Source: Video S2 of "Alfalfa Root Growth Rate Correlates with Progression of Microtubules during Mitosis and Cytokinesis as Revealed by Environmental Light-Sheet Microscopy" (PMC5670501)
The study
The authors make transgenic alfalfa (Medicago sativa) plantlets from somatic embryos, film their living roots for hours by light-sheet microscopy, and measure root elongation and the duration of cell division stages in the epidermis and outermost cortex layer of the root meristem.

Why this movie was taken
It is one of three example recordings used to measure root elongation. The plantlet stably expresses 35S::GFP:MBD, GFP fused to the microtubule-binding domain of mammalian MAP4, so green marks microtubules. The root grows from a block of solidified medium into liquid medium at 22°C, lit from both sides by the light sheet. Single panel showing the apical part of one root; Z-stacks were taken every 5 min for 3 h (37 frames, clock in hours at top left). The methods describe maximum intensity projections; that this movie is one is likely but not stated. Scale bar 20 µm.

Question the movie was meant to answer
Does the position of the root tip change over 3 h, by how much and how steadily, and what can be seen of the microtubule label in its cells meanwhile?

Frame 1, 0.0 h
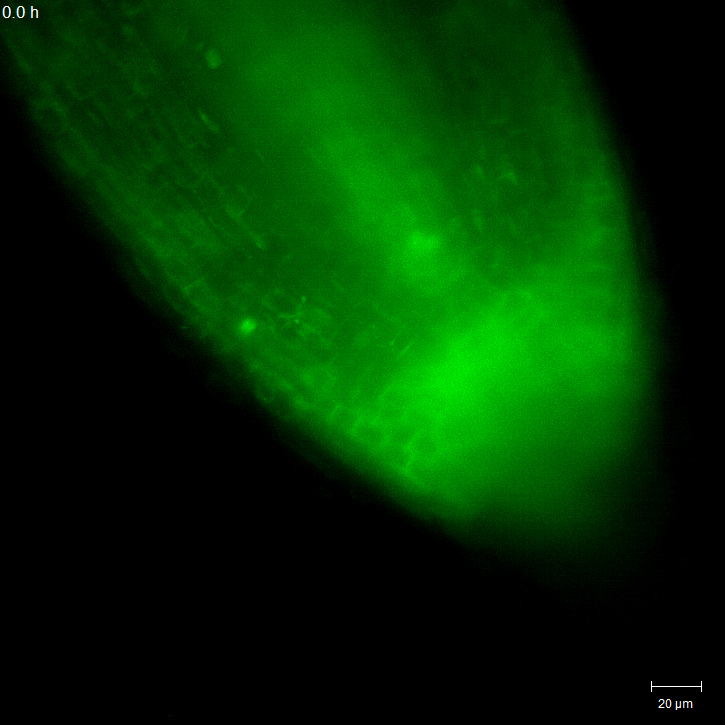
This is the apex of a living alfalfa root, a growing organ whose tip is pushed forward by the cells behind it. In roots generally, the meristem adds cells to lengthwise files, and turgor then stretches those cells farther back. Cortical microtubules guide cellulose deposition so that the walls yield mainly along the root axis, while the cap shields the meristem. Tip advance therefore sums the elongation of all the cells between the tip and the anchored base, including any outside this view. The recording tests how far and how steadily that sum moves the tip in 3 h. GFP:MBD binds microtubules, so it can also report their rearrangement during division.

At the start, the tapered apex points obliquely into the medium, and its outer flank keeps orderly files of small cells, outlined by label probably lying mostly in the cell cortex. One patch holds fine, branching filaments, and a few compact bright bodies stand out. They could be division arrays or label aggregates, and one time point cannot decide. The core and the broad bright zone near the cap look diffuse, probably because thick tissue scatters light, so that brightness need not mean more microtubules. The cap edge fades gradually, making sharper flank cells better landmarks for growth.

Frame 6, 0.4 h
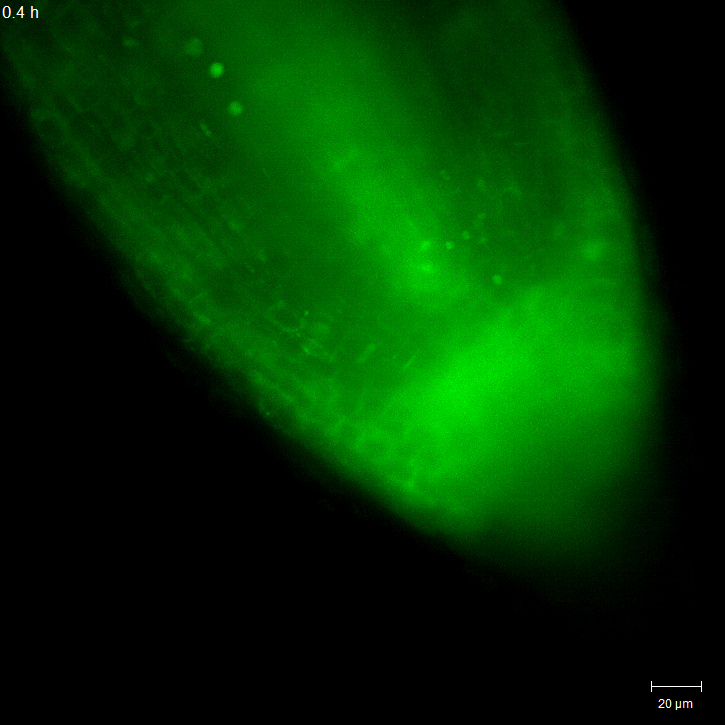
The meristem is completing divisions while the root tip moves forward. Near the flank, one compact bright body widens within about 5 min into a bar lying across its cell file, then fades and is gone by 0.4 h. That sequence fits a phragmoplast, the microtubule array that builds a new cell plate and breaks down once the plate reaches the side walls. This settles part of the earlier doubt: at least this body was a division array, not an aggregate. A second compact array nearer the cap also becomes a transverse bar, and deeper arrays resolve into paired spots, probably phragmoplast rings seen edge-on as their centres clear. Rounded bodies appear farther back, and two of them become compact and bright by 0.4 h, so they are probably mitotic arrays at earlier stages.

Flank cells near the cap advance about 6 µm, and the persistent branched filaments travel with their tissue. Cells farther back move tipward about 4.5 µm, so elongation both within and behind this view probably contributes. These few new walls partition cells; expansion supplies the advance.

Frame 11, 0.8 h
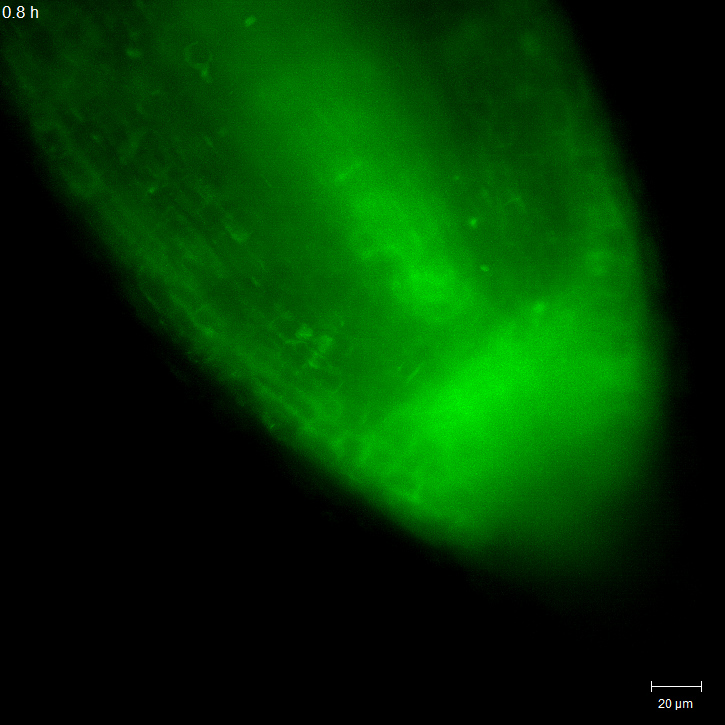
Several cells farther back in the meristem pass through cytokinesis while the root keeps advancing. Two neighbouring compact bodies open within about 5 min into a ring and a bar, then break into arcs and fade. The rounder, dimmer body beside them condenses by 0.6 h and only later opens into a ring. This supports the earlier reading: these were dividing cells, at staggered stages. Phragmoplast microtubules probably disassemble at the centre and reassemble at the rim as the cell plate grows outward; view angle would explain ring versus bar.

Deeper arrays also fade and new ones appear, so division continues in several cells. The transverse bar nearer the cap fades too, but a slender one beside it persists, so not every bar is a brief phragmoplast.

Flank cells near the cap move about 5–6 µm tipward and those farther back about 4 µm, so elongation behind this view probably supplies much of the advance.

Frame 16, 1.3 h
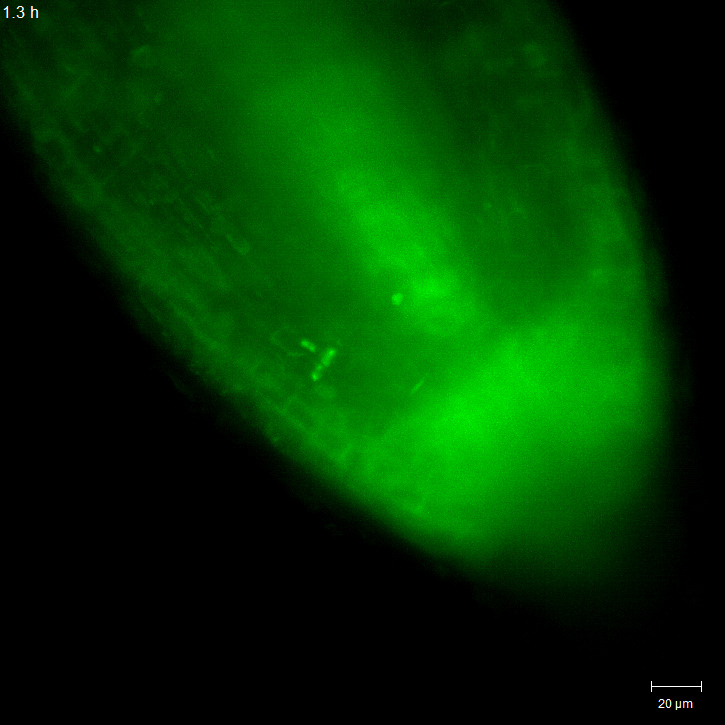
The cluster of dividing cells shifts as the root keeps advancing: arrays farther back finish while others nearer the cap sharpen. The ring farther back breaks into bright remnants that are still present at 1.2 h and gone by 1.3 h, consistent with its cell finishing cytokinesis.

In the outer tissue nearer the cap, a ladder-like array brightens about two- to threefold and narrows slightly, from about 4.5 to under 4 µm, into a beaded bar about 13–14 µm long across the file. This slow condensation over about 25 min suits a preprophase band, the cortical ring that marks the future division site, though a long-lived phragmoplast is not excluded. The rounded, granular body beside it, probably a spindle, separates into two halves along the file at 1.2 h, as a spindle does in anaphase. At 1.3 h it is a short, bright bar along the file, perhaps the first phragmoplast microtubules between the daughter nuclei. A compact body also appears beside the core at 1.2 h and becomes rounder, probably another mitotic array.

The slender persistent bar and flank cells near the cap move about 5 µm tipward, and cells farther back nearly 4 µm, so advance continues at a similar rate.

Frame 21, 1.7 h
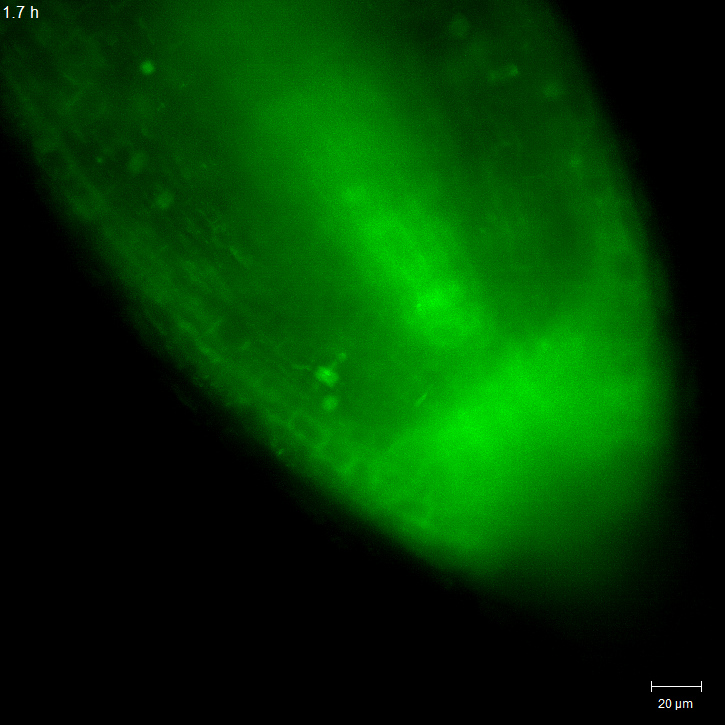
Near the cap, one cell enters mitosis as its neighbour completes cytokinesis, while the root keeps advancing. The beaded bar holds for about 10 min, weakens, breaks into spots at 1.6 h and by 1.7 h gives way to a bright body at its centre. This favours the preprophase-band reading: in plant cells the band disappears as the nuclear envelope breaks down, and the spindle's equator forms in its plane (PMC5443160). Beside it, the short bar rounds up within about 5 min, opens into paired bars, breaks into spots and is gone by 1.7 h, as expected of a phragmoplast expanding and disassembling. A third, dimmer body just tipward of the band condenses at 1.6 h.

Farther back, a body that stayed dim and rounded for about 15 min splits in two at 1.6 h and condenses into one bright body at 1.7 h, probably anaphase followed by a young phragmoplast; its neighbours stay diffuse, probably earlier in division. On the opposite flank a transverse array appears.

The persistent slender bar and flank cells near the cap advance about 5 µm, cells farther back about 4 µm, so growth continues at a nearly steady rate.

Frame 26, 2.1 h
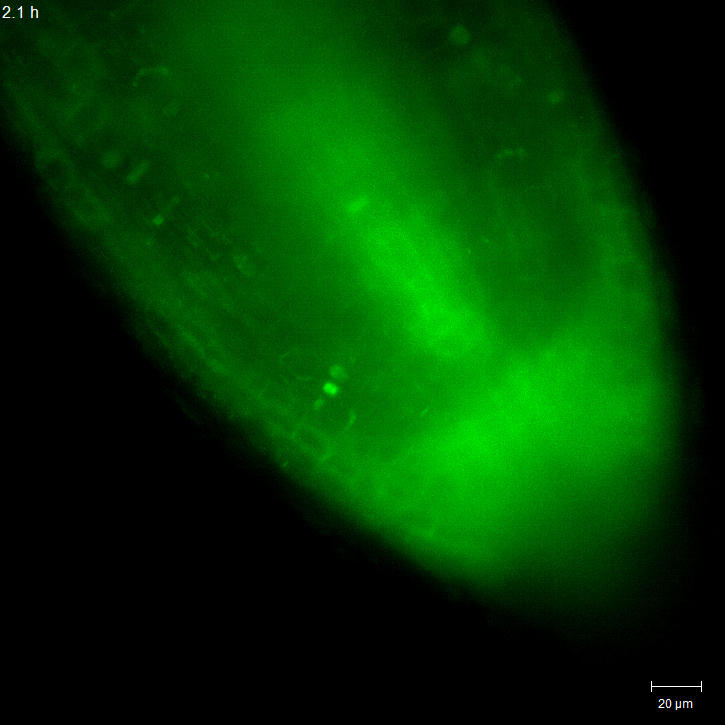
Several meristem cells move from mitosis into cytokinesis together, while the root keeps advancing. Farther back, the body that condensed at 1.7 h elongates within about 5 min, opens into an oval ring and is left as arcs, which supports reading it as a young phragmoplast. Its two diffuse neighbours follow 10–15 min later, turning compact and then into transverse bars; one soon brightens at one end, as an edge-on phragmoplast may when it clears centrally and expands toward the side walls.

Near the cap, the body at the former band site stays rounded for about 15 min, then separates into two halves along the file at 2.0 h. That fits a spindle passing from metaphase to anaphase. By 2.1 h a bright pair of short bars lies there, probably an early phragmoplast around a cell plate. A body beside it opens into a widening ring, then arcs. On the opposite flank a beaded transverse row sharpens, perhaps another preprophase band. In the core, a new bar appears.

The slender bar, now short and faint, and flank cells near the cap advance about 5 µm, cells farther back about 4 µm, which again points to elongation both within and behind this view.

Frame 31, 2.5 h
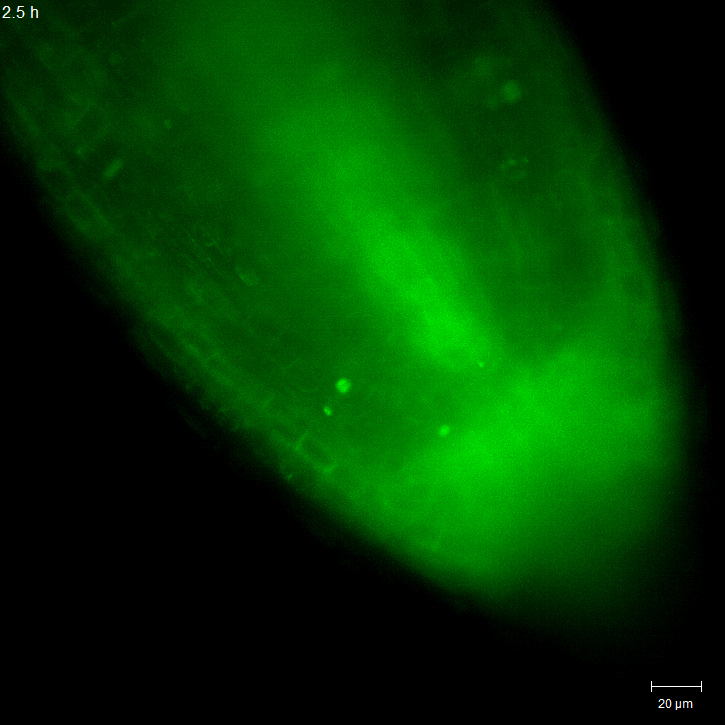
Division continues as a relay between neighbouring cells, one finishing cytokinesis as the next advances, while the root keeps growing. Near the cap, the paired bars lengthen across the file within about 10 min, brighten at their ends and leave mainly a spot by 2.5 h. This supports the early-phragmoplast reading and completes one cell's passage from band to spindle to phragmoplast at the same site. The dim body beside them lingers for about 20 min, then gives way to a compact bright body, probably a late spindle or young phragmoplast, although the first array's remaining end could overlap it. Closer to the cap, the slender bar is gone at 2.2 h, just as a rounded body appears about 7 µm away; the body turns compact and bright at 2.5 h. The bar may have been a preprophase band, though the offset weakens the link.

Farther back, a diffuse body condenses and becomes a bar, while its neighbour's bar widens, breaks into spots and vanishes. The core bar also widens and breaks up, consistent with a phragmoplast. The beaded row on the opposite flank holds until 2.4 h and starts to break up at 2.5 h.

Flank cells near the cap advance about 5 µm and those farther back about 3.5 µm.

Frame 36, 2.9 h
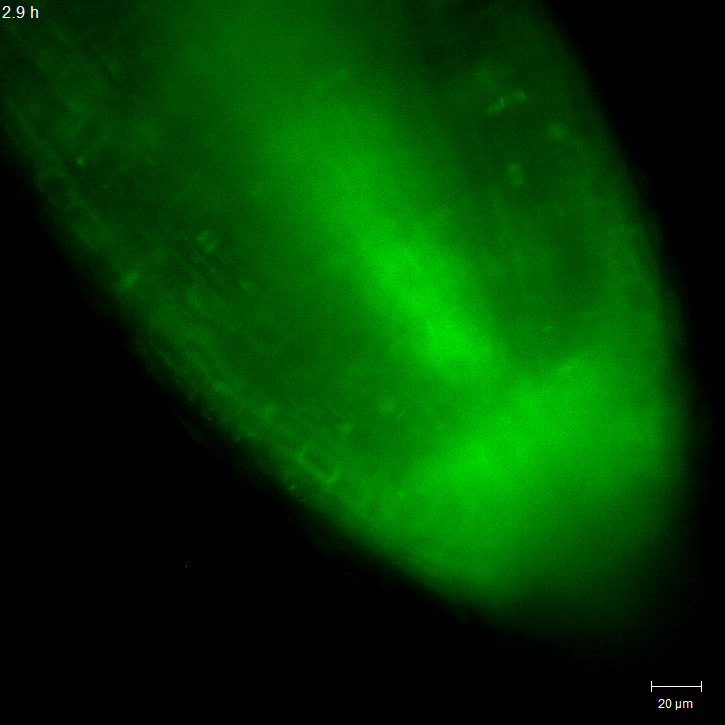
Cell division continues across the meristem while the root's advance slows. On the opposite flank, the beaded row breaks up by 2.6 h, and a rounded body takes its place at 2.7 h, lasts about 10 min and divides into two halves along the file by 2.9 h. This repeats what the near-cap cell did, as expected if a preprophase band gives way to a spindle that then enters anaphase. A diffuse body in the outer flank's meristem likewise becomes paired at 2.9 h.

Near the cap, the compact body opens into paired bars within about 5 min, stretches across its file into a beaded row and is gone by 2.9 h, so it was probably a young phragmoplast. Nearer the outer flank, another array becomes compact and bright at 2.8 h, lengthens within 5 min and fades. Farther back on the opposite flank, a rounded body condenses at 2.7 h and becomes a transverse row of spots about 16 µm wide, consistent with a phragmoplast approaching the side walls.

Flank cells near the cap advance about 4 µm, those farther back about 3 µm. Total advance near the cap is now about 34–35 µm, with no stall. Steps near the cap have shortened from about 5.7 to 4 µm, and cells farther back show the same decline, so the slowing is real but gradual.

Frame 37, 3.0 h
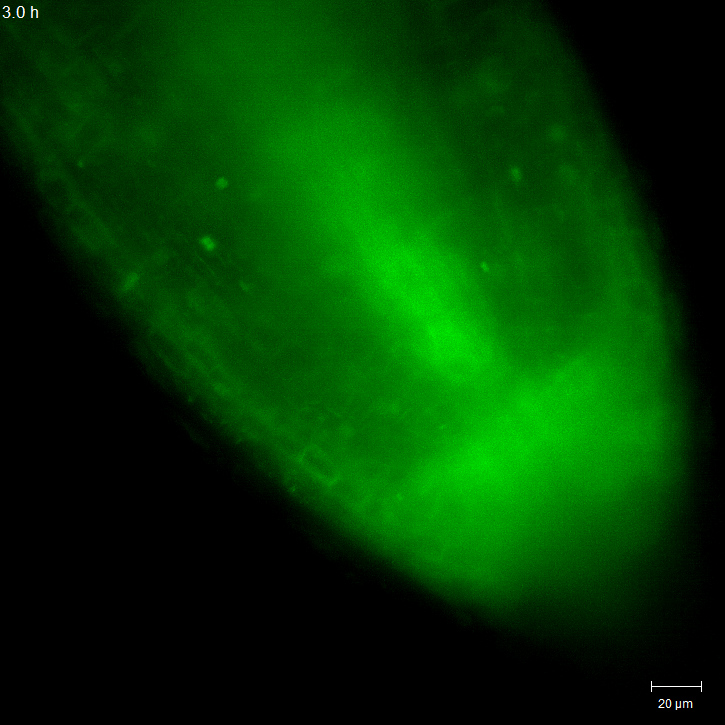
Division is still relaying from cell to cell in the last 5 min of the recording. Farther back, the transverse row of spots collapses to a faint trace, which supports reading it as a late phragmoplast that disassembled as the new cell plate neared the side walls. On each flank, a paired array becomes brighter and more compact, as the near-cap cell did after its spindle halves separated; both are probably young phragmoplasts, and a darker line in one may mark its cell plate. Another compact body appears suddenly behind the one on the outer flank and another beside the core. These may be spindles or early phragmoplasts, but if this is not a full projection, a small change in depth could also reveal them. The rectangular outline of one flank cell persists, so this label does not turn over like the division arrays.

Flank cells advance 1 µm or less, too little to judge a change in rate. Over 3 h, cells near the cap moved about 35 µm, with the rate falling gradually from about 12.6 µm per hour in the first hour to 10.6 in the last, while meristem cells kept dividing. Cells farther back moved about 27 µm, so elongation within this view contributed too. At similar distances along the root, the opposite flank advanced about 4–5 µm less than the outer flank, so the apex also turned by roughly 2°.

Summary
An alfalfa root advances because cells behind its tip expand, while meristem cells divide and add walls that partition this growth. Cells near the cap were carried about 35 µm in 3 h, and cells farther back about 27 µm, so tissue within the view elongated slightly and most of the displacement arose behind it. Meanwhile GFP:MBD followed microtubules through staggered divisions. By 0.4 h one compact array had become a bar across its file and vanished, as a phragmoplast does when it finishes a cell plate. Rings and arcs followed farther back at 0.5–1.2 h. Near the cap, a ladder-like array sharpened by 1.3 h and gave way to a rounded body by 1.7 h, probably a preprophase band replaced by a spindle; the body separated into halves at 2.0 h and became a widening bar by 2.3 h. A cell on the opposite flank repeated the sequence, from a beaded row to a rounded body at 2.7 h and halves at 2.9 h. Spindles and phragmoplasts are inferred from shape and sequence, since chromosomes and cell plates are unlabelled.

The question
Yes, the tip region changes position. Comparing 0.0, 0.8, 1.7, 2.5 and 3.0 h, flank cells near the cap move about 35 µm and the diffuse cap edge about 30 µm, roughly 10–12 µm per hour. The advance shows no stall but slows gradually, from about 12.6 µm per hour near the cap in the first hour to 10.6 in the last, and cells farther back slow in parallel. Microtubule label meanwhile persists in some flank cells and forms brief division arrays in others (0.8, 1.7 and 2.5 h especially), but the core stays largely unresolved. The movie shows displacement clearly but answers only partly about precise tip rate: the cap edge is diffuse, the outer flank advances 4–5 µm more than the opposite one, so bending or rotation of about 2° contributes, and without the root base in view drift cannot be excluded.

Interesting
Two cells went from a transverse band to a rounded body, then separated halves, then a compact bright array, spending about 10–15 min as a rounded body and about 5 min as halves. If these are band, spindle, anaphase and young phragmoplast, the label alone can stage divisions here. Confidence is moderate; a chromatin marker would test it, and would also show whether dividing cells have dividing neighbours, as near the cap at 1.7 and 2.5 h, more often than chance.

A slender transverse bar near the cap lasted from 0.0 to 2.1 h and vanished just as a rounded body appeared about 7 µm away at 2.2 h. It could be a long-lived preprophase band preceding mitosis, or stable cortical bundles. The timing favours a link, the offset weakens it; following depth would help decide.

Cells near the cap outran those farther back by about 8 µm over roughly 170 µm of axis, suggesting slow meristem stretching of about 2% per hour. The direction is fairly certain, the rate rough. Three-dimensional tracking of many cells, with the root base as reference, would separate growth from bending or drift.

